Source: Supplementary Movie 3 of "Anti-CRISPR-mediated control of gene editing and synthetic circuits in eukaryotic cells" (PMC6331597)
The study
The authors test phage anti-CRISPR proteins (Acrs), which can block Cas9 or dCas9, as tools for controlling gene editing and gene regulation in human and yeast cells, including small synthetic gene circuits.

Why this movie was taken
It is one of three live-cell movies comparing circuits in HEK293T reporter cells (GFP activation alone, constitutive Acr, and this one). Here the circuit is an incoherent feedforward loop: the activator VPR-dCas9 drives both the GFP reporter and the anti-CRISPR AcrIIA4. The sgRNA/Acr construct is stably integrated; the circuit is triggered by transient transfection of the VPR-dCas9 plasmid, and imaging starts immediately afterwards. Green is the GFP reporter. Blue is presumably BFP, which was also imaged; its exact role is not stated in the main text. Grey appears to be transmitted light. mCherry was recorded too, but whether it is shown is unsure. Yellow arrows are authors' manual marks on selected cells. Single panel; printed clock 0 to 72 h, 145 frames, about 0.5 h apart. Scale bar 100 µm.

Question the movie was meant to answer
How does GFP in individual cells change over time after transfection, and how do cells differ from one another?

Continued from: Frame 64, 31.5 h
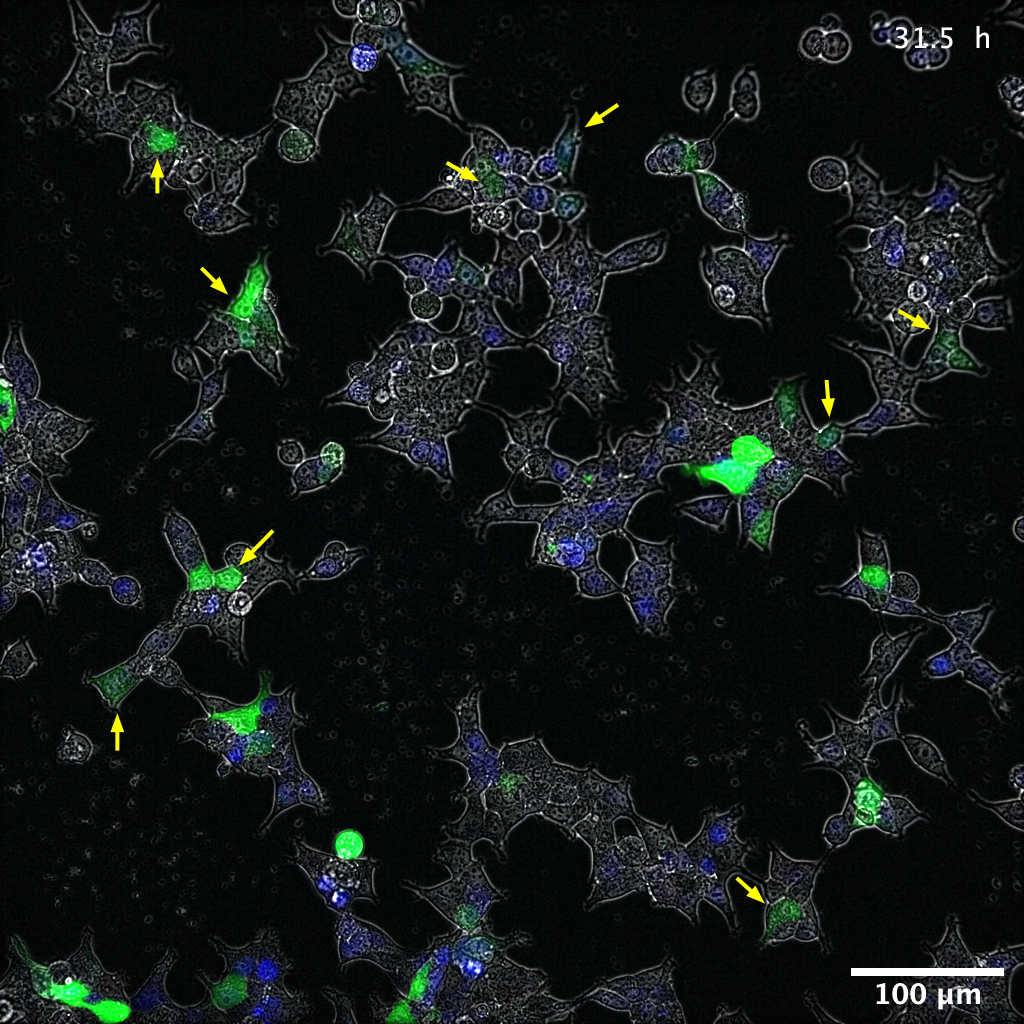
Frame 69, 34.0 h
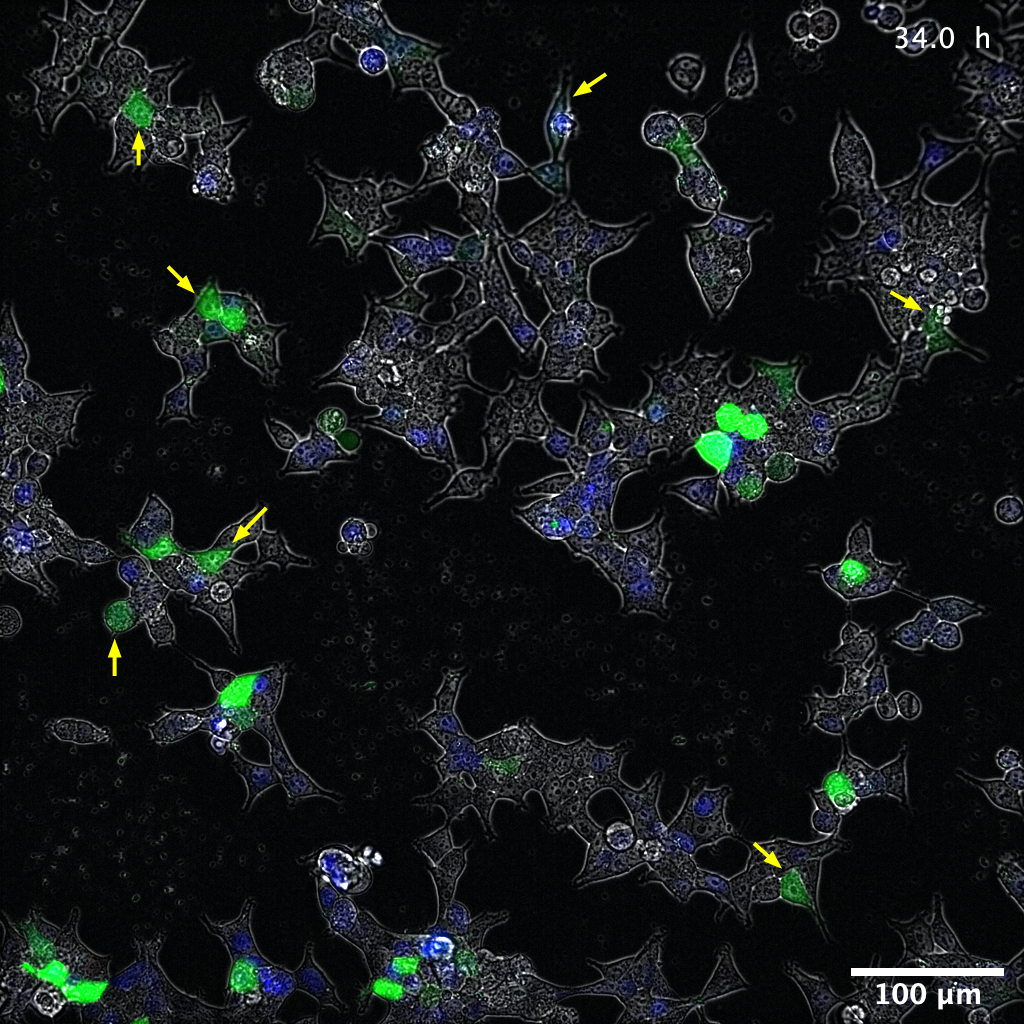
The circuit's GFP is falling by several routes, not all of them repression. The saturated, long-rounded cell in the right-hand island has split into two bright, touching cells by 34 h, which supports a delayed mitosis after all. In the small upper-left island, the two daughters of the 24 to 25 h division contract and then lie side by side, now below saturation; the marked cell in the upper-left cluster also dims. The daughters in the lower-left island have separated and spread, looking weaker, as growth, thinning and possibly AcrIIA4-limited synthesis would predict. The marked cell just below them rounds up, probably for mitosis. Against the trend, the dim daughters beneath the far-right island brighten to about 33 h.

Other losses are too fast for repression of a stable reporter. The rounded, very bright cell near the bottom loses nearly all GFP between 32 and 32.5 h, leaving a pale, swollen GFP halo around refractile remains, so it probably ruptured and leaked its protein. The marked cell at the right-hand island's edge, still at about half its peak at 31.5 h, is GFP-negative by 32 h. The marked cell in the upper central island has two GFP-positive bodies at 33 h and none at 33.5 h, with granular remains nearby. Both probably ended in death or expulsion from the island.

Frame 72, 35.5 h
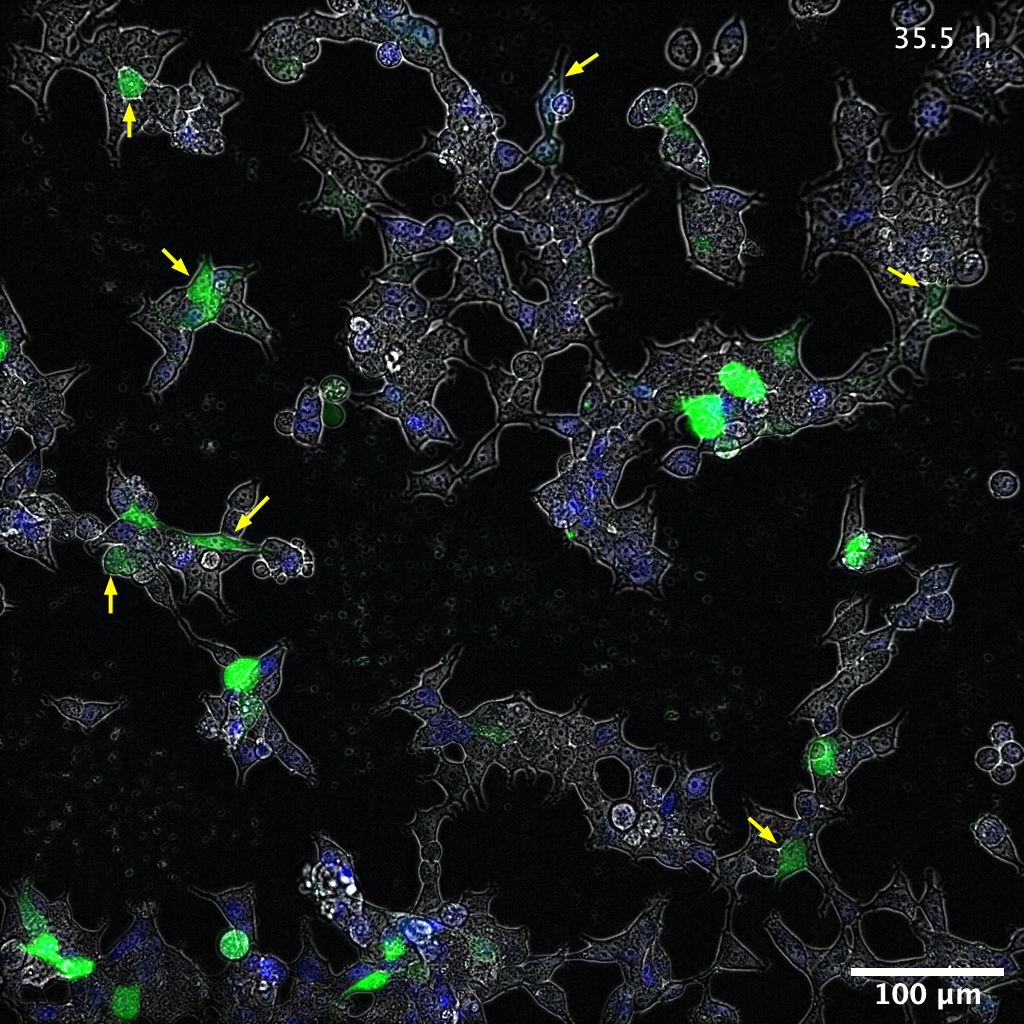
The circuit's GFP is now being passed on mainly through divisions, with little sign of a synchronized shut-off. The second saturated cell in the right-hand island rounds at 34.5 h, has two lobes at 35 h and respreads by 35.5 h, so it probably divided. A large reporter load, and presumably AcrIIA4, therefore does not prevent proliferation. The marked round cell below the lower-left island's daughters gives two small dim cells at 35 h, supporting the mitosis I proposed; by 35.5 h its GFP is weaker, as spreading and dilution would predict. The marked upper-left cluster cell rounds at 35 to 35.5 h, probably for mitosis, so its brighter signal may be concentration rather than renewed synthesis.

The strong cell in the island below the lower-left one also rounds up. A bright cell below the right-hand island looks granular and lumpy but keeps its GFP; an overlying neighbour or stress could explain this.

The second upper central marked cell, separate from the one that lost its GFP at 33.5 h, persists as a thin spindle with weak GFP and a body rich in presumed BFP lying over it.

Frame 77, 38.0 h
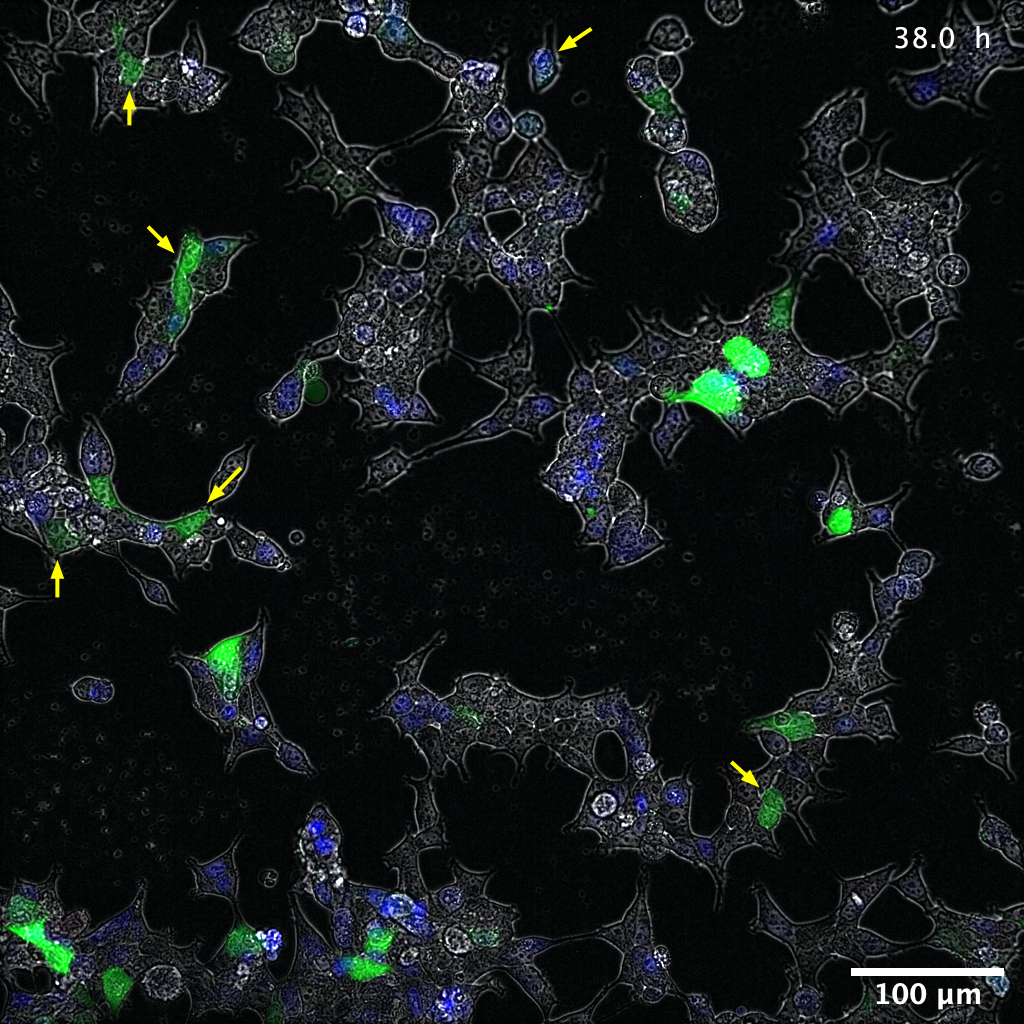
The circuit's GFP is now being shared by further divisions and removed by sudden losses, with no clear new activation. The marked upper-left cell, round at 35.5 h, is two adjoining GFP-positive bodies at 36 h, which then stretch apart and dim. The marked cell near the lower right rounds at 37 h and is two equal GFP-positive cells at 37.5 h. Their brightness peaks at rounding because the cell is thickest then, so that peak need not mean a burst of synthesis. The strong cell in the island below the lower-left one respreads by 37 h without a visible split, so its rounding need not have been mitosis. The two saturated bodies in the right-hand island persist, the lower one extending a process.

Beneath the far-right island, the two remaining GFP-positive cells round up, and the marked one loses its signal by 37.5 h and its partner by 38 h, leaving blebbed remains. Each loss takes about half an hour, so death with leakage is far likelier than AcrIIA4 repression or dilution. The marked upper central spindle survives as a small, weak, now isolated body.

The bright cell below the right-hand island is smooth and compact by 38 h, with a blebbed body separate beside it, so the granular material probably belonged to a neighbour.

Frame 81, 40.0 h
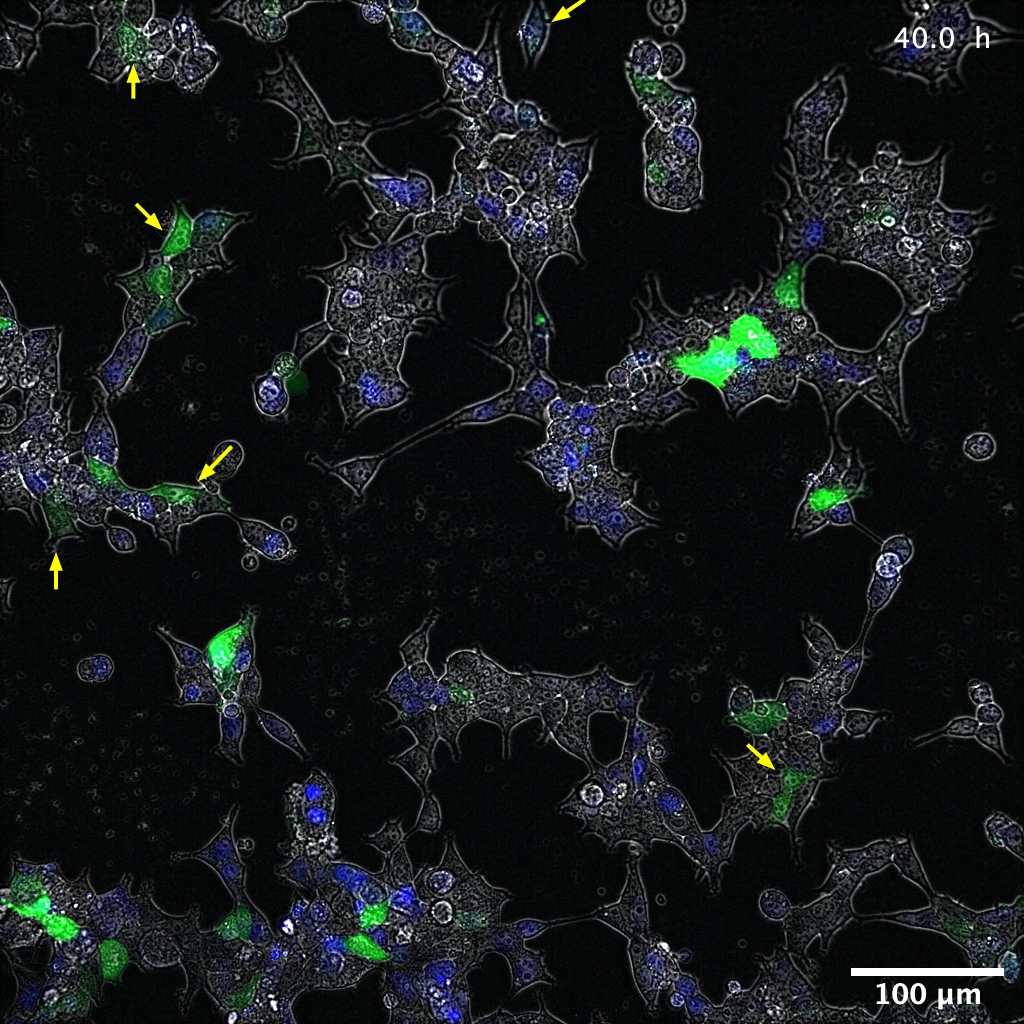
The circuit shows no shared shut-off in this interval. Most positive cells keep the reporter they already made, and spreading accounts for much of the brightness change. The two daughters of the marked cell near the lower right flatten against each other and then draw apart into a forked outline by 40 h, weakening as they thin, too quickly for repression of a stable GFP to be the likely cause. The marked upper-left cluster cell and its sister also spread and look diffuse. The compact cell below the right-hand island flattens from about 39.5 h yet stays bright.

A faint new GFP signal appears in the far-right island by 40 h, in a cell beside a refractile body. It is probably a late onset, since that place had no reporter at 38 h.

In the small upper-left island, the marked cell and its sister pull apart into two separate cells of similar, moderate GFP, as expected of inheritance from the parent that divided at 24 to 25 h. The saturated pair press together and flatten, so any AcrIIA4 effect there remains hidden. The weak upper central cell stays attached as a spindle, further evidence that it is alive.

Meanwhile a cellular bridge forms between two central islands by 40 h; the bright speck on it is probably debris.

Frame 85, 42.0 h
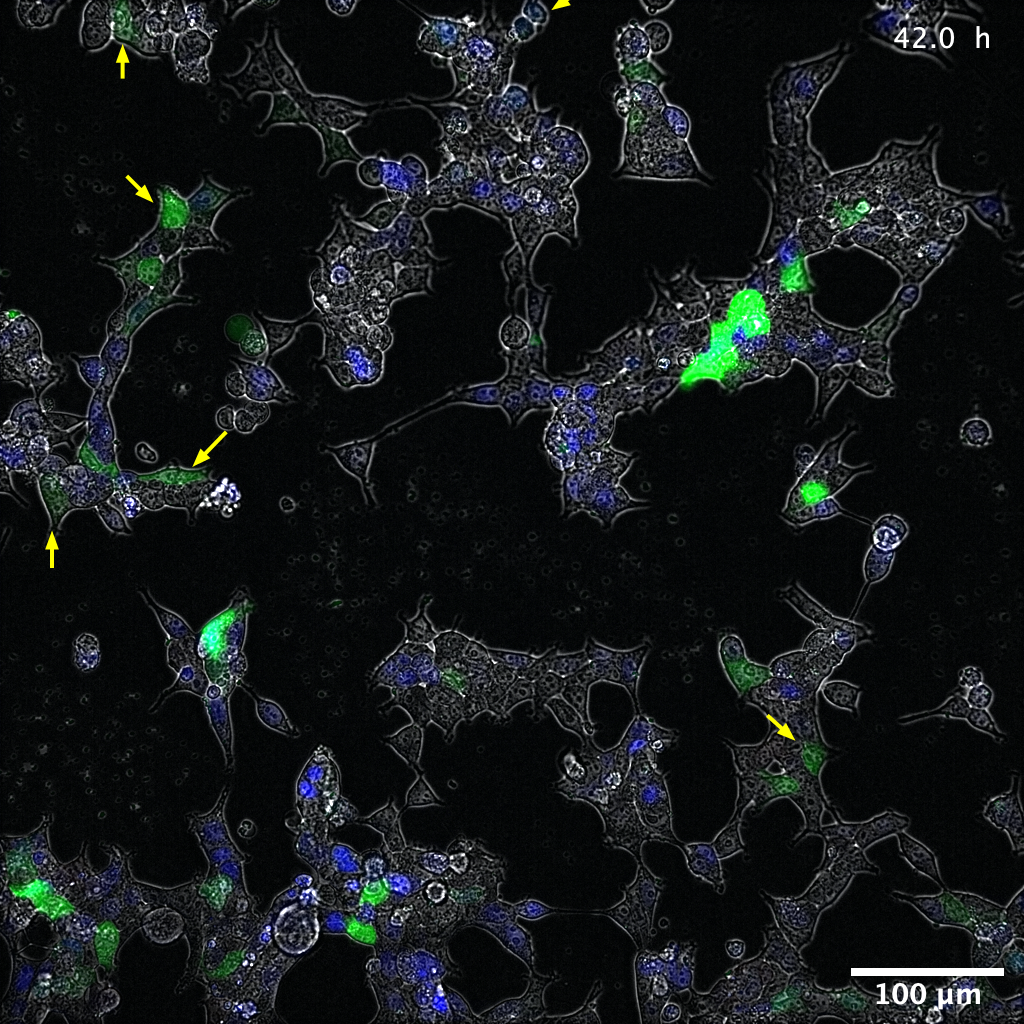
The circuit is still igniting in at least one cell while older GFP is carried through shape changes and divisions. In the far-right island, GFP beside the refractile body triples between 40 and 42 h, from none at 38 h, so this is genuine late synthesis rather than only a change of shape. A smaller GFP-positive cell above the saturated pair also grows brighter. Delayed plasmid entry or a low early dose could explain such lateness; this cell should also be making AcrIIA4.

The daughters of the marked cell near the lower right are fully separate by 41 h and sit well apart at 42 h, similarly dim, as equal inheritance and respreading predict. The weak upper central spindle rounds by 41.5 h and is two small touching bodies at 42 h, a probable division at the field edge. The saturated pair persists, and the strong cell below the lower-left island stays bright as it compacts, so neither reveals AcrIIA4 repression.

At the lower-left island's tip, a cell with presumed BFP and little GFP contracts at 41 h and fragments into blebs by 42 h, probably apoptosis. Death is therefore not confined to cells with high GFP.

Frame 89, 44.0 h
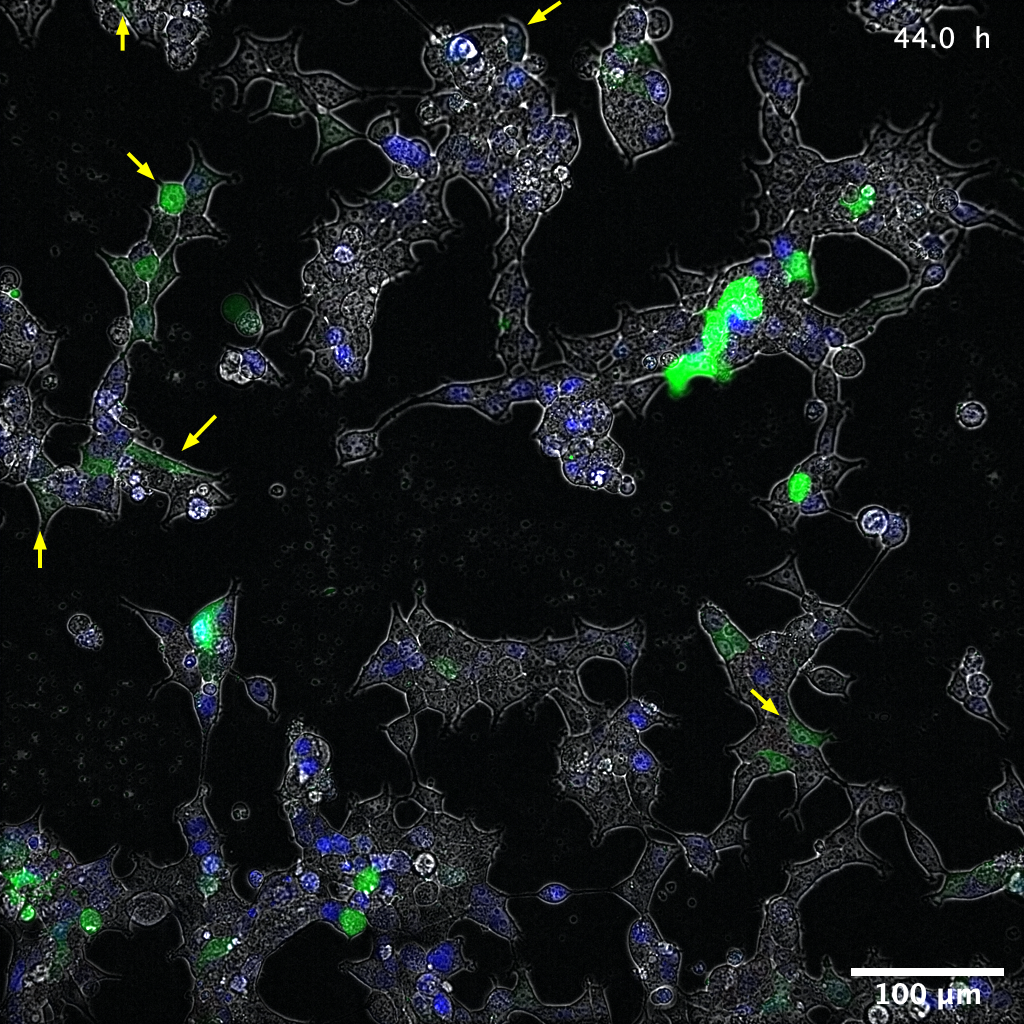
The circuit keeps one late output rising while most others hold or thin. In the far-right island, the newly lit cell gains more than half again in GFP by 44 h, so its activation still outruns any brake. The marked cell in the small upper-left island compacts and its signal looks denser, whereas the lower-left island's marked daughters thin and the separated pair near the lower right spreads, both staying dim. That fits dilution with little new synthesis, but AcrIIA4 repression cannot be isolated. The saturated pair pushes out lobes and remains off-scale. The strong cell in the island below the lower-left one begins to lose GFP, by about a fifth.

GFP-negative cells change too: a round cell on the central bridge respreads by 43 h, possibly after mitosis, and cells rich in presumed BFP at the tip of the bottom island retract and bleb by 43.5 to 44 h, probably under stress or dying.

The marked upper central cell is two distinct bodies at 42.5 to 43 h, which supports its division; by 44 h they have flattened together against the neighbouring island.

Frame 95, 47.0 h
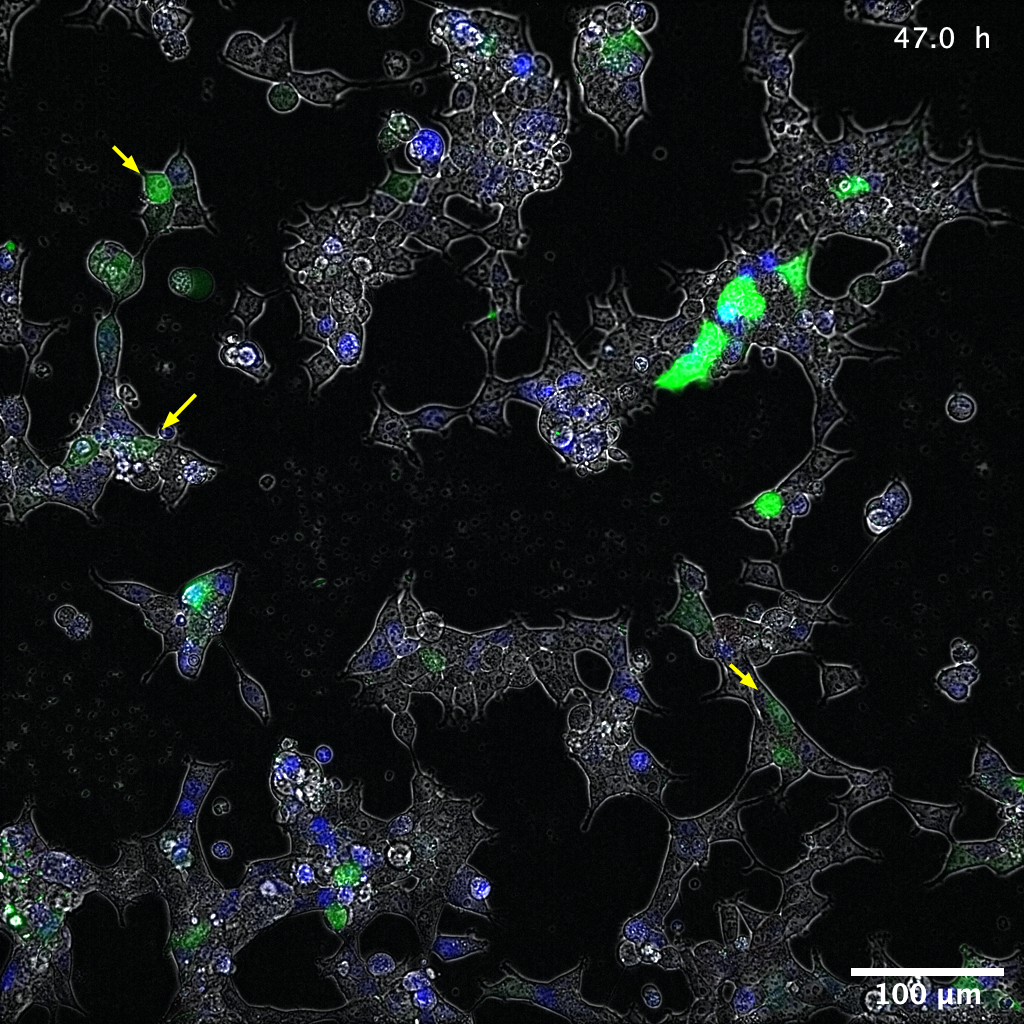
The circuit's outputs are diverging. In the far-right island, the late cell levels off by 45 to 47 h after rising since about 40 h. The strong cell in the island below the lower-left one loses roughly a third of its GFP between 44 and 47 h without rupturing, a steady fall that reduced synthesis and turnover could give, though its granular neighbours make damage possible. The smaller cell above the saturated pair keeps brightening.

The saturated pair in the right-hand island resolves into one rounded and one elongated cell, both still off-scale, so any AcrIIA4 brake in them stays hidden. The marked cell near the lower right and its sister draw into a narrow file yet stay dim, which fits low synthesis but not specifically repression. The lower partner in the small upper-left island rounds and swells from about 46 h, possibly before mitosis or from stress; no split is visible.

Death also removes output: a bright round cell near the lower-left corner loses its GFP between 44 and 44.5 h amid refractile fragments, too fast for repression. The presumed-BFP-rich tip of the bottom island keeps blebbing, strengthening the reading of death. By contrast, a similar cell in the bright island above withdraws its long process, rounds at 45.5 h, blebs briefly and partly respreads by 47 h, so blebbing alone does not mean death.

